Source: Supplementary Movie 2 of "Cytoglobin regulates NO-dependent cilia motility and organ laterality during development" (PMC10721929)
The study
The authors use CRISPR/Cas9 to make zebrafish mutants in cygb2, a cytoglobin gene, and ask what the protein does during development, including in left-right placement of organs, cilia and nitric oxide signalling.

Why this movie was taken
It is part of the basic description of the mutant, paired with a wild-type movie (Supplementary Movie 1). It shows the heartbeat of one live cygb2 801a embryo (4-bp frame-shift deletion in exon 1) at 2 days post fertilization, in ventral view. No treatment is mentioned. It is a single-panel colour bright-field view with no fluorescent marker; according to the methods, live embryos were anaesthetised in tricaine, mounted in low-melt agarose and treated with PTU to prevent pigmentation. Recorded at 60 frames/s; the file has 37 frames and no printed clock, and it is not stated whether every recorded frame was kept. The bar reads "20 pixel"; no size in µm is given. Left and right are not labelled.

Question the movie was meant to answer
Where does the beating heart lie relative to the midline, and to which side, if any, does it loop?

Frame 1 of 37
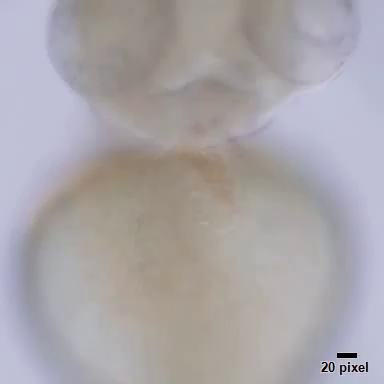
The heart of a two-day zebrafish embryo is a young two-chambered pump lying between the head and the yolk. Blood normally drains across the yolk in the common cardinal veins, enters the atrium, passes to the ventricle and leaves through the outflow tract toward the gill arches. In wild-type zebrafish, motile cilia in Kupffer's vesicle drive a flow that biases Nodal signalling to the left. The heart tube then jogs left and bends, leaving the ventricle to the right of the atrium. Cytoglobin can bind oxygen and consume nitric oxide, so this cygb2 mutant tests whether losing the protein alters that placement.

Here the embryo has well-formed eyes and a large yolk, and red cells already carry enough haemoglobin to mark blood without a label. A compact pool of blood begins near the midline just behind the jaw and slants tailward to one side, probably inside a heart chamber. If the image is not mirrored, that is the embryo's left. More diffuse blood lines the opposite shoulder of the yolk, probably venous return. The chamber walls are too faint to separate atrium from ventricle, and one still cannot show contraction, so the loop direction remains open.

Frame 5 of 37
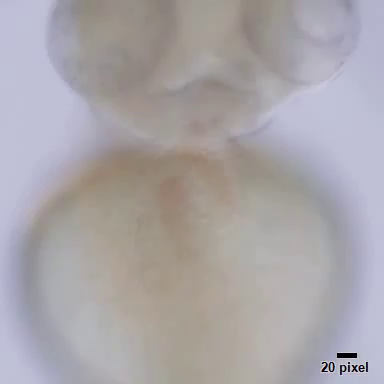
The heart is beating: one chamber empties while its neighbour refills. The pool slanting tailward from behind the jaw stays filled through the first three frames, which are near-repeats, then pales. As it pales, a second, elongated pool appears across the midline, probably on the embryo's right, densest at its headward end and tapering over the yolk. The change takes only about two frame steps, so contraction is far more likely than venous drift. The blood on the yolk shoulder barely changes.

The two pools lying side by side suggest a looped heart, not a straight midline tube. The paired wild-type movie shows the same step in mirror image: a chamber reaching toward the jaw pales while a chamber tapering over the yolk fills on the other side. In normal embryos of this age the atrium is on the left and the ventricle on the right (PMC7914448). By that comparison, the ventricle here is probably the left pool, now ejecting, and the atrium the right one, refilling from the yolk. That would be a reversed loop, though no marker or blood route confirms it yet.

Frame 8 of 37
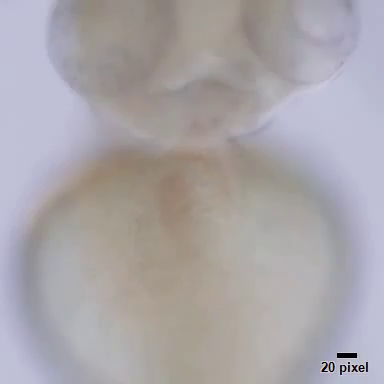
The left chamber is finishing its contraction while the right one reaches its fullest. The left pool keeps paling until only a faint streak marks its outer edge, and much of the band between it and the jaw fades too. The right pool deepens and widens until the frame before last, then its tail over the yolk pales slightly. If the left chamber is the ventricle, as the mirror-image wild-type heart suggests, this is late ejection with the atrium filling alongside it. It is not blood passing directly from one pool to the other, because a ventricle does not empty into its atrium unless the valve region leaks.

Some blood remains behind the jaw, but the part that fades with the left pool behaves like the chamber's own outflow end, not like steady venous flow. The blood on the yolk shoulder, which is probably venous, does not change. The slight paling of the right chamber's tail may be the first sign of its own contraction. Blood leaving an atrium should then reach the left chamber next.

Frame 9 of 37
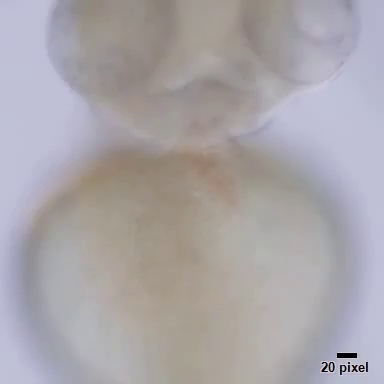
The right chamber has contracted and the left has filled, so this is the step in which blood most likely passes from atrium to ventricle. The right pool, full a frame ago, has lost nearly all its dense blood. The left chamber is filled again, slanting tailward from behind the jaw much as it did at the start. The wild-type heart makes the same switch in mirror image, and there a bridge of blood can be seen joining the emptying chamber to the filling one. Here the crossing itself is missed, but the match supports an atrium on the right and a ventricle on the left.

The whole exchange falls between two neighbouring frames, about 17 ms at the recording rate. The earlier ejection took several frames, and hearts at this age usually beat two to three times a second, so frames were probably dropped. Times worked out from frame number are therefore minimum estimates.

Blood now runs almost unbroken from behind the jaw into the left pool, as expected of a ventricle open toward its outflow tract. Left and right still assume an unmirrored image.

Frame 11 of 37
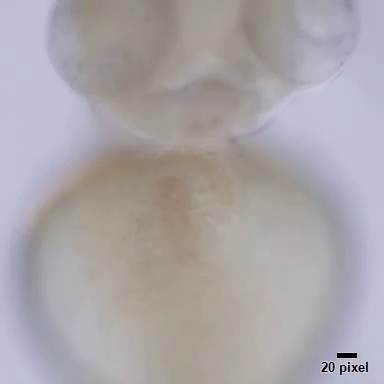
The left chamber ejects again and the right refills, so the alternation recurs at the same sites. The left pool stays nearly full at first. Then, in one step, it falls to a thin band along its outer side while the right chamber fills, densest at its headward end and tapering over the yolk. The jump is too complete for one short interval, so intermediate stages were probably lost here.

The right chamber has filled again about seven frames after its first filling. At 60 frames/s that would mean roughly eight beats per second. Embryos of this age in tricaine beat about 129 times a minute, or just over two per second (PMC13498993), so most recorded frames are probably missing.

The right pool tapers tailward like an atrium drawn out toward the veins on the yolk, while the left pool, when full, points toward the jaw like a ventricle with its outflow. The wild-type heart has the same two shapes on opposite sides. This favours a reversed loop, although neither inflow nor ejection is resolved and the sides assume an unmirrored image.

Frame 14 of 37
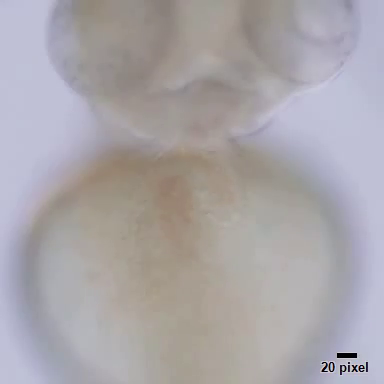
The heart is late in left-chamber ejection, with the right chamber held full. The first three frames of this interval are near-repeats, so their stillness is not a true pause. In the last step the left chamber's remaining band and the blood behind the jaw thin further, while the right pool gains slightly on its midline side and its far tail begins to pale. This fits a ventricle nearly emptied on the left and an atrium about to contract on the right.

The right pool is densest at its headward end and no separate stream is seen entering its tail. That does not count against an atrium, because the wild-type atrium also looks densest headward while its tail tapers toward the yolk veins. A deeper or thicker headward part of the chamber would give this gradient. The band behind the jaw rises and falls with the left chamber, so it is better read as the ventricle's outflow end than as venous inflow. A reversed loop remains the better fit, though no blood is seen crossing between chambers.

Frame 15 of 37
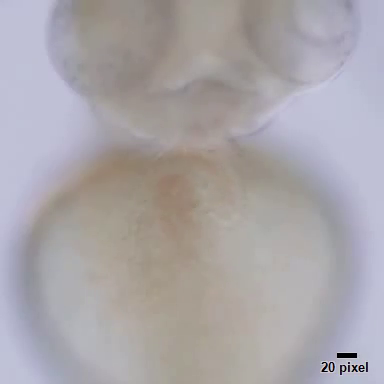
The right chamber seems to be starting its contraction. Its far tail over the yolk shortens, and blood gathers strongly along its midline edge, the side facing the other chamber, while its headward part stays dense. The left chamber is at its emptiest, with only a trace along its outer side. An atrium beginning to squeeze from its venous end would gather blood this way, toward the atrioventricular canal, although a chamber tilting in depth could look similar.

In other zebrafish, contraction starts at the inflow region, spreads through the atrium and then reaches the ventricle (PMC3473062). A wave starting at the yolk end of the right chamber therefore fits an atrium on the right. The wild-type heart rounds up its yolk-side chamber in the same way before the opposite chamber fills. If this reading is right, the left chamber should fill next, just as the right one empties.

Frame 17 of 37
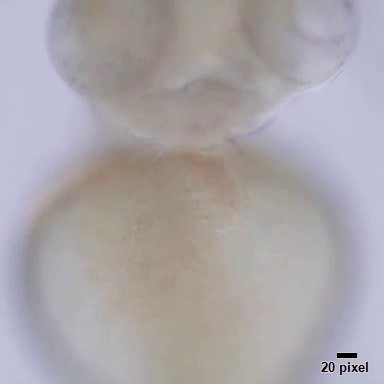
The heart completes a switch, and this time an intermediate stage is visible: the right chamber contracts and the left one fills. The right chamber first loses its whole tail and becomes a round pool still pressed against its midline edge. It then empties completely. At the round stage the left chamber has already begun to fill, along its outer side at least as much as behind the jaw. A frame later it holds a broad, dense pool.

This order, from yolk-end tail to midline edge to opposite chamber, is what blood would follow from a right atrium through the canal into a left ventricle. The wild-type heart goes through the same order in mirror image, with a visible bridge of blood between its chambers. A left atrium filling from the jaw side fits less well, because the left chamber does not fill from its jaw end first. Pale tissue still lies between the two pools, so the crossing is inferred, and the sides assume an unmirrored image. Within those limits the loop looks reversed.

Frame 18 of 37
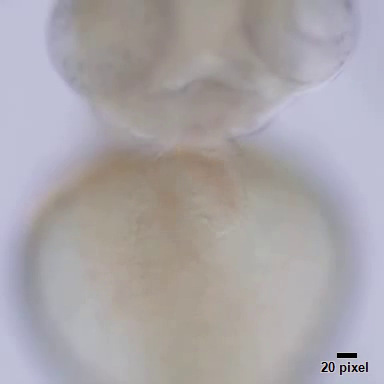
The left chamber starts to eject and the right starts to refill within a single frame step. Blood behind the jaw and in the left pool's headward part pales clearly, while the blood along the chamber's outer side stays almost as dense as before. Blood leaving a ventricle through its jawward outflow end first would look like this. Across the midline, a narrow streak appears where the right chamber had just emptied and trails faintly tailward over the yolk, as an atrium relaxing and drawing in venous blood would show.

The streak is separated from the left pool by paler tissue, and it lies on the side of the right chamber away from the canal. That favours entry from the yolk veins over backflow from the left chamber, but no stream is resolved. No jet toward the gill arches is seen either, so ejection is inferred from where the blood is lost. These details fit the reversed arrangement seen in the last switch.

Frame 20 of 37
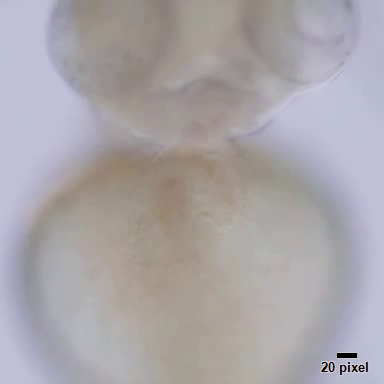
The left chamber goes on ejecting while the right one fills. The narrow streak becomes a broader, denser pool. Its headward end advances and darkens, and its tail reaches farther over the yolk while staying pale and tapered. Meanwhile the left pool thins to a broken band along its outer side, probably blood left as the wall closes in.

A right atrium filling from the yolk while a left ventricle empties toward the jaw accounts for both changes. The wild-type heart fills its tapering, yolk-side chamber at the same stage, but on the opposite side of the midline. The pool's headward growth need not mean that blood leaves there. In the last switch the right chamber gathered its blood at the midline edge just before emptying, so it probably fills from tail to head and then empties sideways toward the canal. Movement of the chamber in depth could add to the appearance, and no blood is seen entering from a vein.

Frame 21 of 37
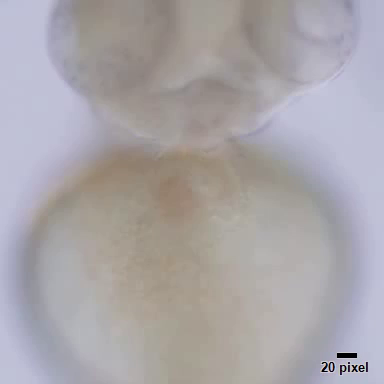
The heart is at the end of left-chamber ejection, with the right chamber starting to contract. The right pool has lost its tail over the yolk and become short and round, with blood gathered strongly along its midline edge. It did the same in the previous cycle just before it emptied. Meanwhile the broken band in the left chamber almost disappears and most of the curved band behind the jaw fades with it, while blood on the yolk shoulder stays. So much changes in one step that intermediate stages were probably lost.

The band behind the jaw empties with the left chamber and not with the yolk-shoulder blood, so it probably belongs to that chamber's outflow end. A right atrium squeezing from its yolk end as a left ventricle finishes ejecting fits all of this. Tilting in depth could still contribute to the rounding, and no blood is seen crossing or leaving toward the gill arches.

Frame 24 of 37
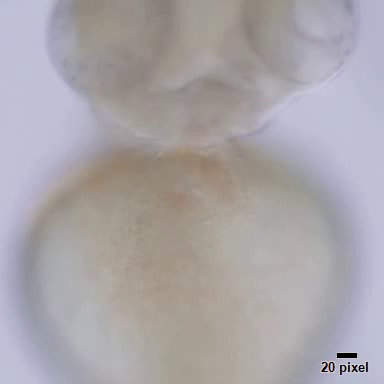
The right chamber empties and the left fills, repeating the switch from atrium to ventricle. The round right pool first looks unchanged over three frames. These are near-repeats, and the wild-type movie has the same stillness at the same place, so this is not a pause in the beat. Then, in one step, the right chamber loses most of its blood while the left regains a slanting band, densest just behind the jaw.

The blood left on the right is a small patch, flattened across the chamber's axis, that extends toward the midline. The tail, outer side and headward part have cleared around it. The last blood therefore lies on the side facing the left chamber, where a canal would be. The wild-type heart also keeps its last atrial blood next to the canal at this stage. Pale tissue still separates the patch from the left band, so the crossing is not resolved. The order and place of emptying nevertheless support a right atrium feeding a left ventricle.

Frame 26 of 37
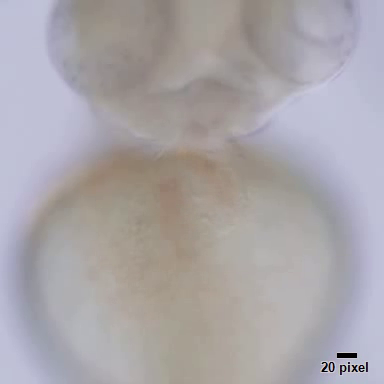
The heart passes from the end of right-chamber contraction into the next filling. First the flattened patch changes place: its midline part clears, while blood appears on the chamber's outer side with a faint trail running tailward. Over the same step the left chamber keeps its blood and even gains a little along its outer side. The patch therefore did not simply turn. The old blood at the midline edge was probably the last to leave toward the left chamber, and the blood on the outer side is the start of the refill.

Only then does the right pool deepen into a long column, advancing headward and tapering over the yolk, as the left band pales and thins. A right atrium that relaxes and begins to fill before a left ventricle has visibly ejected would behave this way. Blood on the right reappears with no loss on the left, which is hard to explain by flow from a left atrium into a right ventricle. No venous stream is seen joining the tail, so its source is inferred.

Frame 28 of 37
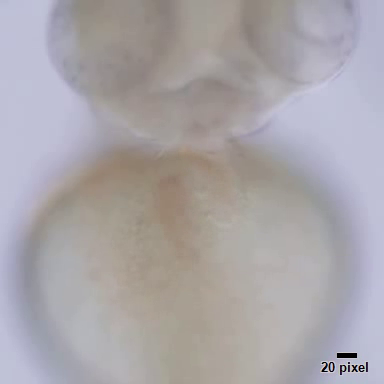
The left chamber ejects most of its blood while the right one fills broadly. The left band fades to a faint stain, leaving a thin arc behind the jaw. The right column deepens and widens, mostly in its headward half, with little further headward advance. Its tail stays narrow and slants toward the midline over the yolk.

A faint refractile edge at the left chamber's tailward end sharpens and moves headward as the blood fades. It moved the same way when this chamber emptied in earlier beats, so it is probably the ventricle's wall or apex drawing up as the muscle shortens. Tilting in depth could contribute. In the wild-type heart an edge at the matching end of the opposite, jaw-linked chamber also moves with the beat, while the scalloped pericardial rim around it stays still.

Ejection and atrial filling overlap here as they do in the wild-type heart, but with the sides exchanged. No jet toward the jaw is visible, so the direction of ejection rests on the blood lost there.

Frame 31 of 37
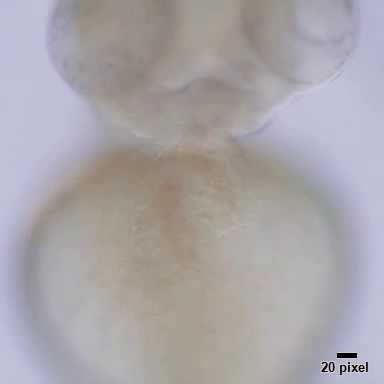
The heart finishes one ejection, begins the next right-chamber contraction, and is then seen partway through another cycle. The right pool first broadens toward the midline while keeping its tail. It then loses the tail and rounds up, its blood gathered at the midline edge, just as the left chamber regains a little blood along its outer side. This is the third time that rounding on the right has come with, or just before, filling on the left, as expected of an atrium contracting into a ventricle.

In the current frame the right chamber is again a narrow column with a tail, and the left holds a patchy band behind the jaw and along its outer side. The rest of the emptying on the right and filling on the left was probably skipped, because the wild-type movie also jumps at this point.

The refractile edge at the left chamber's tailward end sits headward while that chamber is pale and lies farther tailward now that blood is back. This supports the wall shortening proposed at frame 28, and with it a left ventricle.

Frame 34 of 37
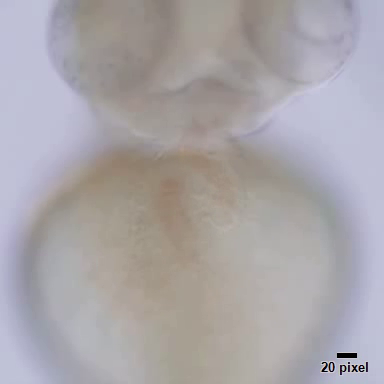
The left chamber starts to empty while the right continues to fill. Both pools are almost unchanged over the first three frames. The wild-type movie holds still at the same place, so this reflects repeated frames and not a rest between beats. In the last step the right column widens and deepens, most clearly in its headward half, while its tail keeps slanting toward the midline. The left band behind the jaw and along its outer side pales and breaks up, though much of its blood remains.

The refractile edge at the left chamber's tailward end shifts slightly headward in that same step, as expected if this chamber is starting to contract. A left ventricle beginning to eject beside a filling right atrium explains all three changes. The opposite arrangement, a left atrium pushing blood into a right ventricle, would require blood to enter the right chamber at the canal on its midline side. Here the right chamber's midline edge is still the palest part of it.

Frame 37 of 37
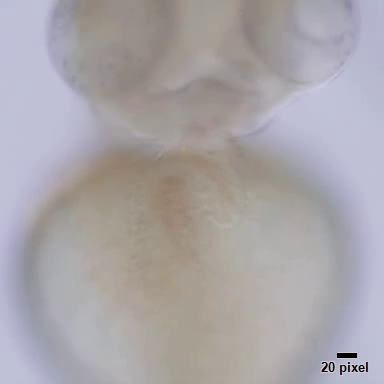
The heart ends the movie late in left-chamber ejection, with the right chamber well filled. The right pool broadens and becomes blunt at its headward end, while the left band thins to a faint stain behind the jaw and along its outer side. The refractile edge at the left chamber's tailward end moves headward as that chamber empties. At its emptiest, one frame before the end, the right chamber's tail also pales a little. The last frame then nearly repeats an earlier one, so the return of the tail is not a reversal of flow. The right chamber has not yet rounded up against the midline, so its contraction is not seen before the recording stops.

Across the movie, the right chamber repeatedly drew its blood from the yolk end to the midline edge before the left one filled, and the left one then emptied toward the jaw. The wild-type heart runs the same sequence in mirror image. The heart therefore spans the midline with its atrium probably on the right and its ventricle on the left, a reversed loop. Chamber markers would confirm it, and the sides assume that both movies are unmirrored.

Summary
A two-day zebrafish heart moves blood from veins on the yolk into the atrium, then through the ventricle toward the gill arches. The blood's own haemoglobin makes the chambers visible here. In this cygb2 mutant, two chambers lie side by side behind the jaw and fill in alternation. The one on the probable right, which tapers over the yolk, behaves as the atrium. The one on the left, which bends toward the jaw, behaves as the ventricle. The left chamber ejects while the right refills at frames 4–8, 11, 18–20, 26–29 and 34–36. The right contracts and the left fills at frames 8–9, 15–17 and 23–24, and again at 30–31, where most of the step is missing.

One beat takes about 7.5 frames, the same as in the wild-type movie, so these files show no difference in rate. At 60 frames/s this would be eight beats per second. Anaesthetised embryos of this age beat just over twice a second (PMC13498993), so most recorded frames are probably missing. Both files also hold nearly still at frames 1–3, 11–13, 21–23 and 31–33, so these are not pauses in the beat. No progressive change is evident.

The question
The heart lies just behind the jaw and spans the midline, with one chamber on each side. Its loop is very probably reversed, with the atrium on the embryo's right and the ventricle on its left. Normally the atrium is on the left and the ventricle on the right by this age (PMC7914448).

Two observations support this. Within the mutant, the right chamber's tail clears first, its blood gathers at the midline edge, and the left chamber then fills (frames 15–17, 21–24, 30), the order expected from atrium to ventricle. The wild-type heart runs the same sequence, and its beat pattern matches the mutant's much better when one of them is mirrored. Its normal arrangement also argues against a mirrored image.

The authors label this embryo right heart looping and the wild type left, which appears to name the side to which the heart or atrium lies. Others call the normal loop dextral, or rightward (PMC8354640). No chamber marker, resolved venous entry or outflow jet confirms the identities, and one embryo cannot show how often reversal occurs.

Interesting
1. The left chamber's tailward end carries a refractile edge that moves headward in each beat as blood leaves, by roughly half the scale bar (frames 8, 14, 21, 29, 36). This is probably the ventricle's wall shortening. The movement is clear; tilting could contribute. Ventricular myosin staining or myl7:GFP imaging would test it.

2. The right chamber loses its tail before it empties (frames 16, 21, 30), as the wild-type atrium does on the other side. The contraction wave therefore seems to start at the venous pole even in a reversed heart, as in other zebrafish (PMC3473062). Confidence is moderate, because tilting could mimic it. Calcium imaging at verified frame timing would show where each contraction starts.

3. Blood lines the right yolk shoulder far more heavily than the left throughout, an asymmetry not seen in the wild-type embryo. Venous return may be asymmetric along with the heart, but this embryo is rolled to one side, which could explain it. Confidence is low. Labelled red cells and vessels, imaged from both sides in many mutants and siblings, would test it.

